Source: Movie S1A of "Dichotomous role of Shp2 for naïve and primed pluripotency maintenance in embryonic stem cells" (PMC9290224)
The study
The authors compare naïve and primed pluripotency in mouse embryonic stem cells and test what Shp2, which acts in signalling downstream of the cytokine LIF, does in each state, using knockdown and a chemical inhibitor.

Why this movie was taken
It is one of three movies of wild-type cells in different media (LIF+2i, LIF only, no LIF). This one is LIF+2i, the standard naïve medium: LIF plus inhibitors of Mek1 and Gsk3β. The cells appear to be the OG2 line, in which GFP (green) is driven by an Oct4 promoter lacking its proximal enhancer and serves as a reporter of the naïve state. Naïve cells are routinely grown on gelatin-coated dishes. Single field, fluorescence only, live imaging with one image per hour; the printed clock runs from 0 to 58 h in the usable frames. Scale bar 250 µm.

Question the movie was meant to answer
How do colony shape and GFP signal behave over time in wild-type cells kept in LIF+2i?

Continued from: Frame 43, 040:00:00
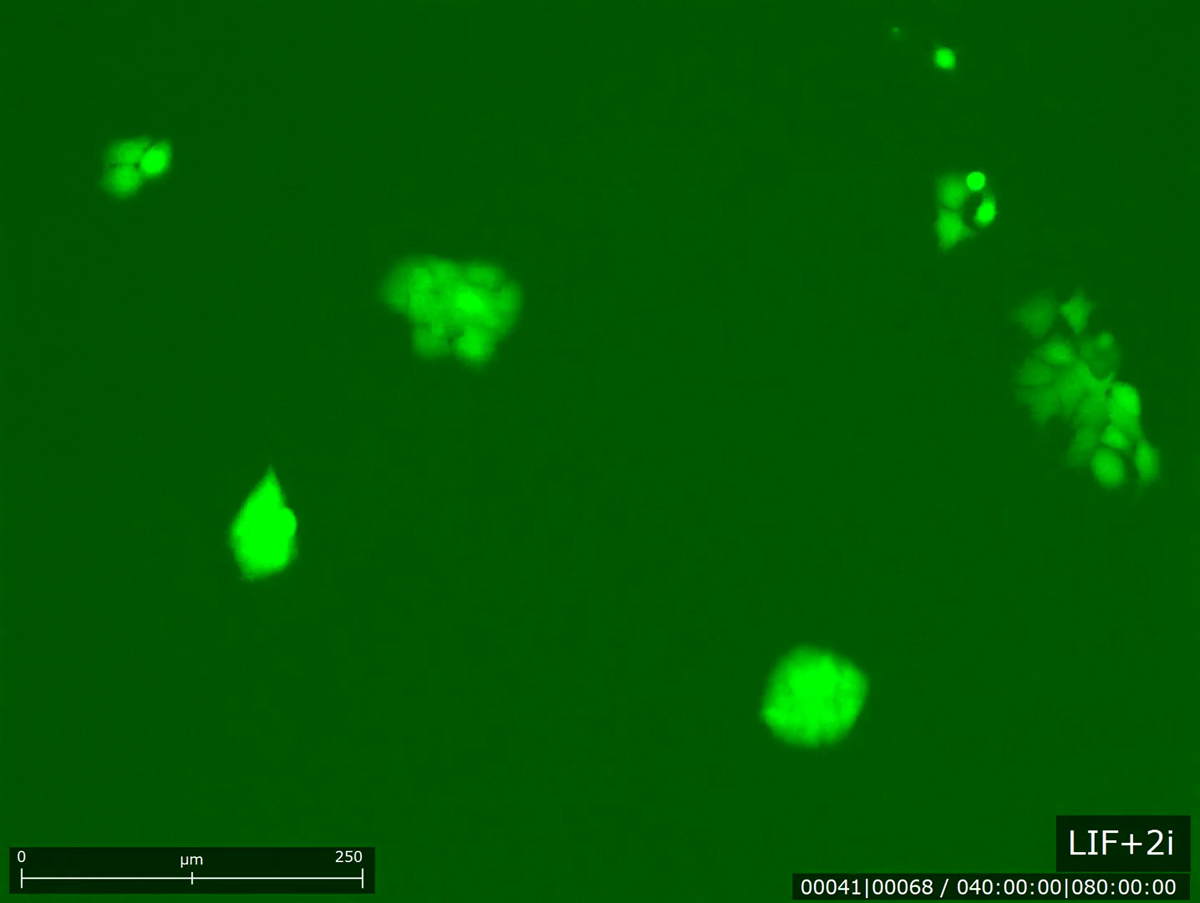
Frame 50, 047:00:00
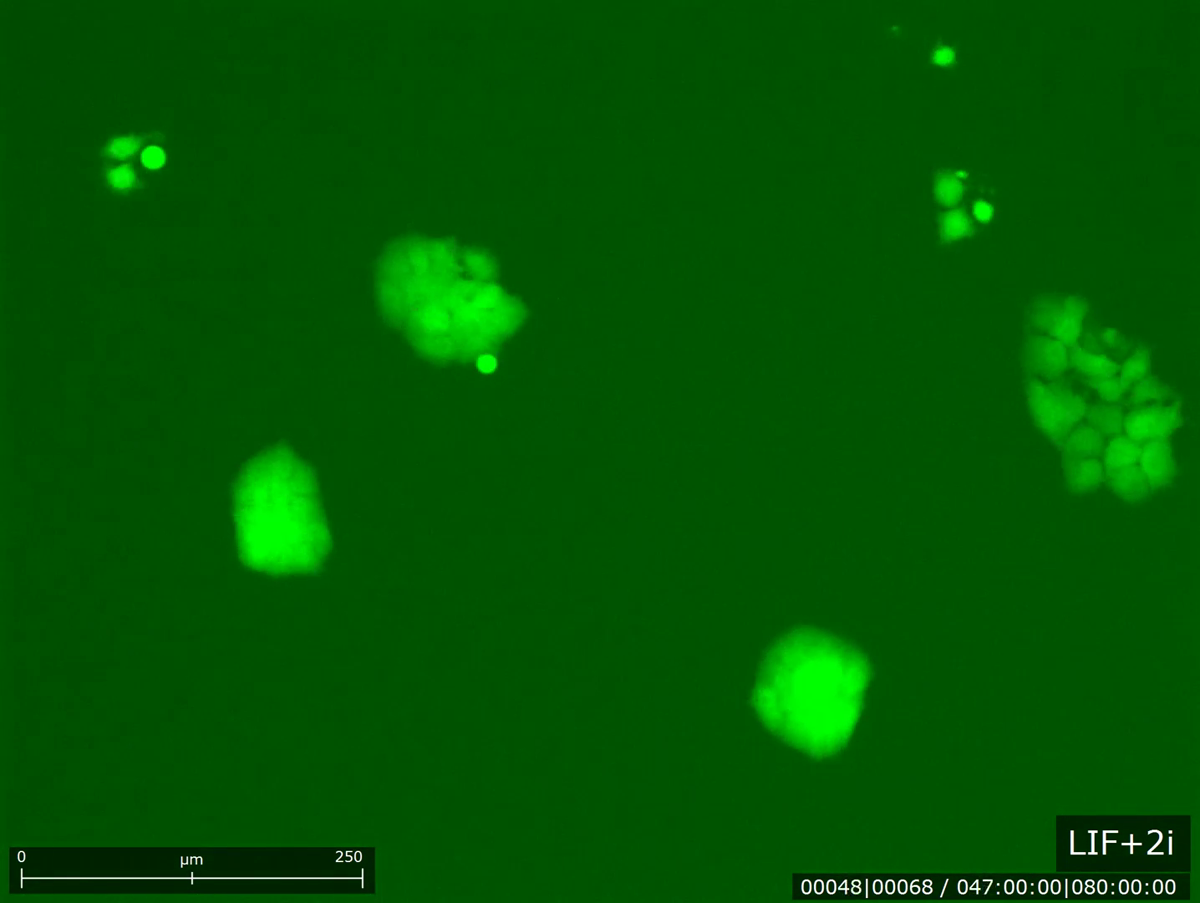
The stem cells in the larger colonies keep growing and re-compacting, while the small groups stall. The lower-left ball finally opens at 41 h: bright, round cells appear at its surface at 41-42 h, individual cells show around a gap by 44 h, and by 47 h they have closed into a smooth colony of about 75 by 100 µm, up from 50 by 85 µm. This fits division and re-spreading followed by cadherin-based compaction, though flattening adds to the footprint. The lower-right colony widens to about 90-100 µm and stays compact. The right-hand cells close many of their gaps and form a cobblestone-like sheet, so their cohesion is increasing, but the body under the small bead at the outer edge is now hard to make out among its neighbours.

The upper-right sphere shrinks to a speck from 41 h, favouring death over division. In the upper-left group, one cell rounds up gradually and by 46-47 h is a smooth, separate sphere about 17 µm across while its neighbours shrink; it could be entering mitosis or losing attachment. The sphere at the central colony's edge at 46-47 h is equally ambiguous. All seven groups retain Oct4-GFP, so reporter activity alone does not predict growth.

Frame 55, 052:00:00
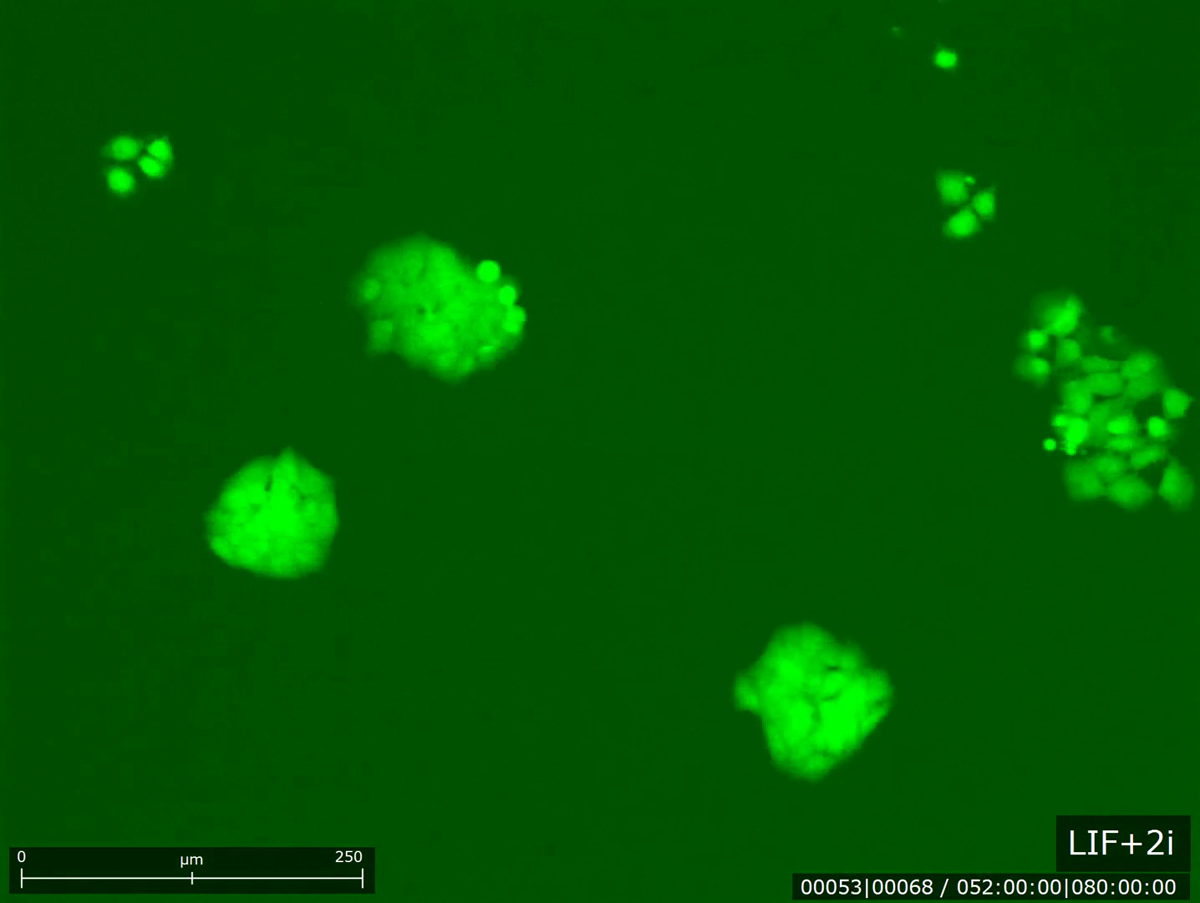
The stem cells go through another burst of division and re-spreading, and Oct4-GFP stays on in all seven groups. The upper-left group gives the clearest case: its 16 µm sphere becomes two round bodies by 49 h, each about 12.5 µm across and so a little under half its volume, which flatten into adjoining cells by 52 h. That sphere was therefore mitotic. The round upper-right cell also re-spreads, so it was viable.

The lower-right colony buds a sphere at 49 h, opens at 50 h and flattens to about 115 µm, revealing individual cells. This comes 17-18 h after its last opening, again near a cell cycle. The lower-left colony starts to gape at 50 h and opens at 51 h, only about 10 h after its last, so different cells may be dividing each time. Thinning probably explains the lost GFP saturation. The central colony carries bright spheres at 49, 51 and 52 h at different edges, as expected if its cells now divide out of step.

The right-hand sheet loosens into more, smaller cells, reversing its earlier cohesion. A bright pair at 50 h suggests division, whereas the fragmented edge body at 51-52 h could be blebbing or dying. At the outer edge, the cell under the small bead is broad, flat and only about a third as bright as the group's median. Thinness could contribute, but this is the one place where a single cell seems to lose reporter signal.

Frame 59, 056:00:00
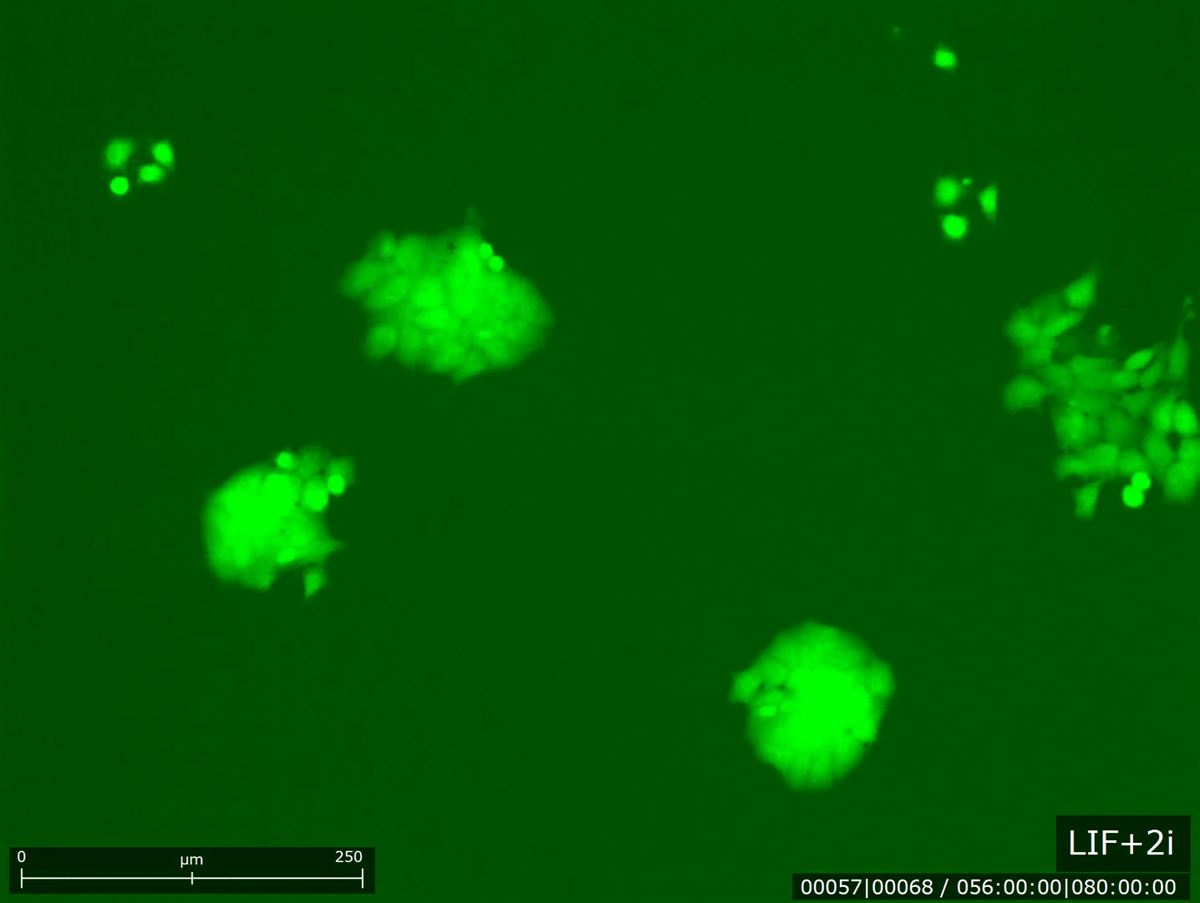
The stem cells continue to divide, loosen and re-compact, and Oct4-GFP stays on in all seven groups. The lower-right cells close the gaps of their last opening by 54 h and draw up into a rounder colony, about 120-125 µm across. Its centre saturates again as the cells pile up, so thickness rather than reporter induction probably explains the brightness.

The lower-left colony, compact at 54 h, loosens along one side and by 56 h carries bright, round cells and one separated cell, perhaps a local round of division, though shedding is possible. The central colony spreads from about 130 to 157 µm. A sphere on its edge at 53 h is replaced by two smaller ones at 54 h, which fits division, but both stay small and round to 56 h, slow to re-spread or being shed.

In the right-hand group, a large sphere at 53 h is gone by 54 h, as expected for mitosis, and a touching round pair at 56 h looks like new daughters. The fragmented body dwindles and disappears, favouring death over blebbing. The upper-left cells gain no number: one rounds up by 55 h, entering mitosis or losing attachment.

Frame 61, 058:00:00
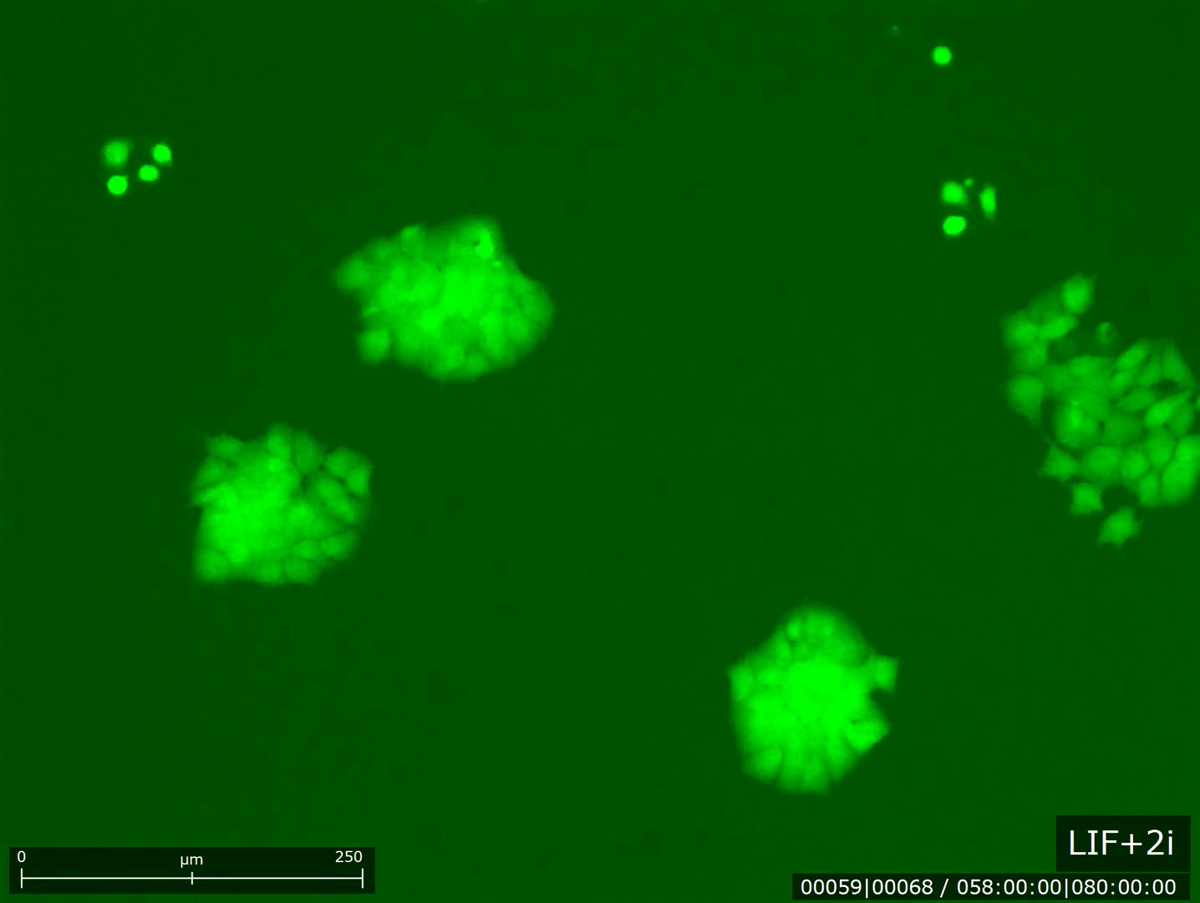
The large colonies finish another round of division and spreading while the isolated cells contract, and Oct4-GFP stays on in all seven groups. In the lower-left colony, the bright, round cells seen at 56 h flatten into the edge by 57 h, and by 58 h individual cells fill a broad colony about 135 by 120 µm. Its footprint rises by nearly half in two hours as its mean GFP falls by about a fifth, too fast for growth alone, so flattening and thinning must contribute. The re-spreading favours mitosis over shedding. The right-hand round pair also becomes spread, angular cells, supporting newborn daughters. The lower-right colony extends a process at 57 h and loses it by 58 h, while the central colony re-smooths.

The upper-left sphere has stayed round for about three hours without dividing, and its two neighbours on the far side have become smaller and rounder. One upper-right cell has also drawn in, and the lone upper-edge cell, long a small ball, shrinks further. Such widespread rounding suggests weakened attachment or early death rather than mitosis. So over 58 h in LIF+2i, the reporter persists in every group whether it grows or stalls, apart from the one faded cell in the right-hand group, and colony shape alternates between compact and spread.

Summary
In LIF+2i, LIF supports the naïve network through Stat3, Mek1 inhibition blocks Erk signalling below Shp2, and Gsk3β inhibition relieves Tcf3 repression. These wild-type mouse embryonic stem cells began as seven small Oct4-GFP-positive bodies. The smallest divided by 2 h. From 13 h, larger clumps repeatedly loosened, showed bright, round cells, re-spread and often re-compacted, probably through mitosis combined with cadherin-based adhesion and cortical tension.

By 58 h the central, lower-left and lower-right groups were dense colonies about 120-160 µm across, and the right-hand group was a loose sheet about 180-200 µm long, partly outside the field. Footprints of these four rose 10- to 15-fold, doubling about every 14-16 h. The other three stalled: one upper-edge cell contracted at 30 h and was a speck by 33 h, the upper-right group reached only a few cells, and the upper-left group held four bodies after a clear division at 47-52 h, three of them small and round. GFP remained in all seven groups.

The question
The movie partly answers it. GFP stayed on from 0 to 58 h in every group, and mean signal above background was about the same at the end as at the start. One right-hand cell is a possible exception. Three colonies grew mostly compact but periodically opened (central 13-14 and 27-29 h; lower-right 15, 32-34 and 49-52 h; lower-left 41-44, 50-52 and 56-58 h), one stayed mostly spread, and three failed to expand. The frames at 0, 22, 32, 47 and 58 h show this best.

In the companion LIF-only and no-LIF movies, GFP is also still visible at 58 h, but mean signal falls by about half as cells scatter. Colony cohesion and brightness therefore separate the media better than whether GFP is on. Thickness and saturation affect brightness, GFP-negative cells would be invisible, a stable protein could outlast promoter activity, and each medium is one field.

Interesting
The lower-right colony opened every 17-18 h and the central one 14-15 h after its first opening, as if related cells divided in partial synchrony. Confidence is moderate to low: the central colony later shows round cells at scattered times, and the lower-left reopened after 10 h. A nuclear histone marker with a FUCCI reporter, imaged every 5-10 min, would test it.

Four groups expanded while three stalled, despite retained GFP. Survival may depend on cell contacts, local density or attachment; the divergence is clear, its cause is not. Plating counted cells on gelatin or laminin, with a caspase reporter and a ROCK inhibitor, would separate these causes.

The right-hand group stayed loose and dimmer, resembling the LIF-only colonies, yet its footprint grew as fast as the others. By about 50 h one non-dividing cell at its edge appeared flat, with about a third of the group's median GFP. Weaker E-cadherin adhesion, stronger matrix adhesion or local exit from the naïve state could explain this, as could thinness. Confidence in the looseness is high, in a different state low. Confocal imaging with a constitutive fluorophore, then staining for E-cadherin, Nanog and Klf4, would distinguish these.

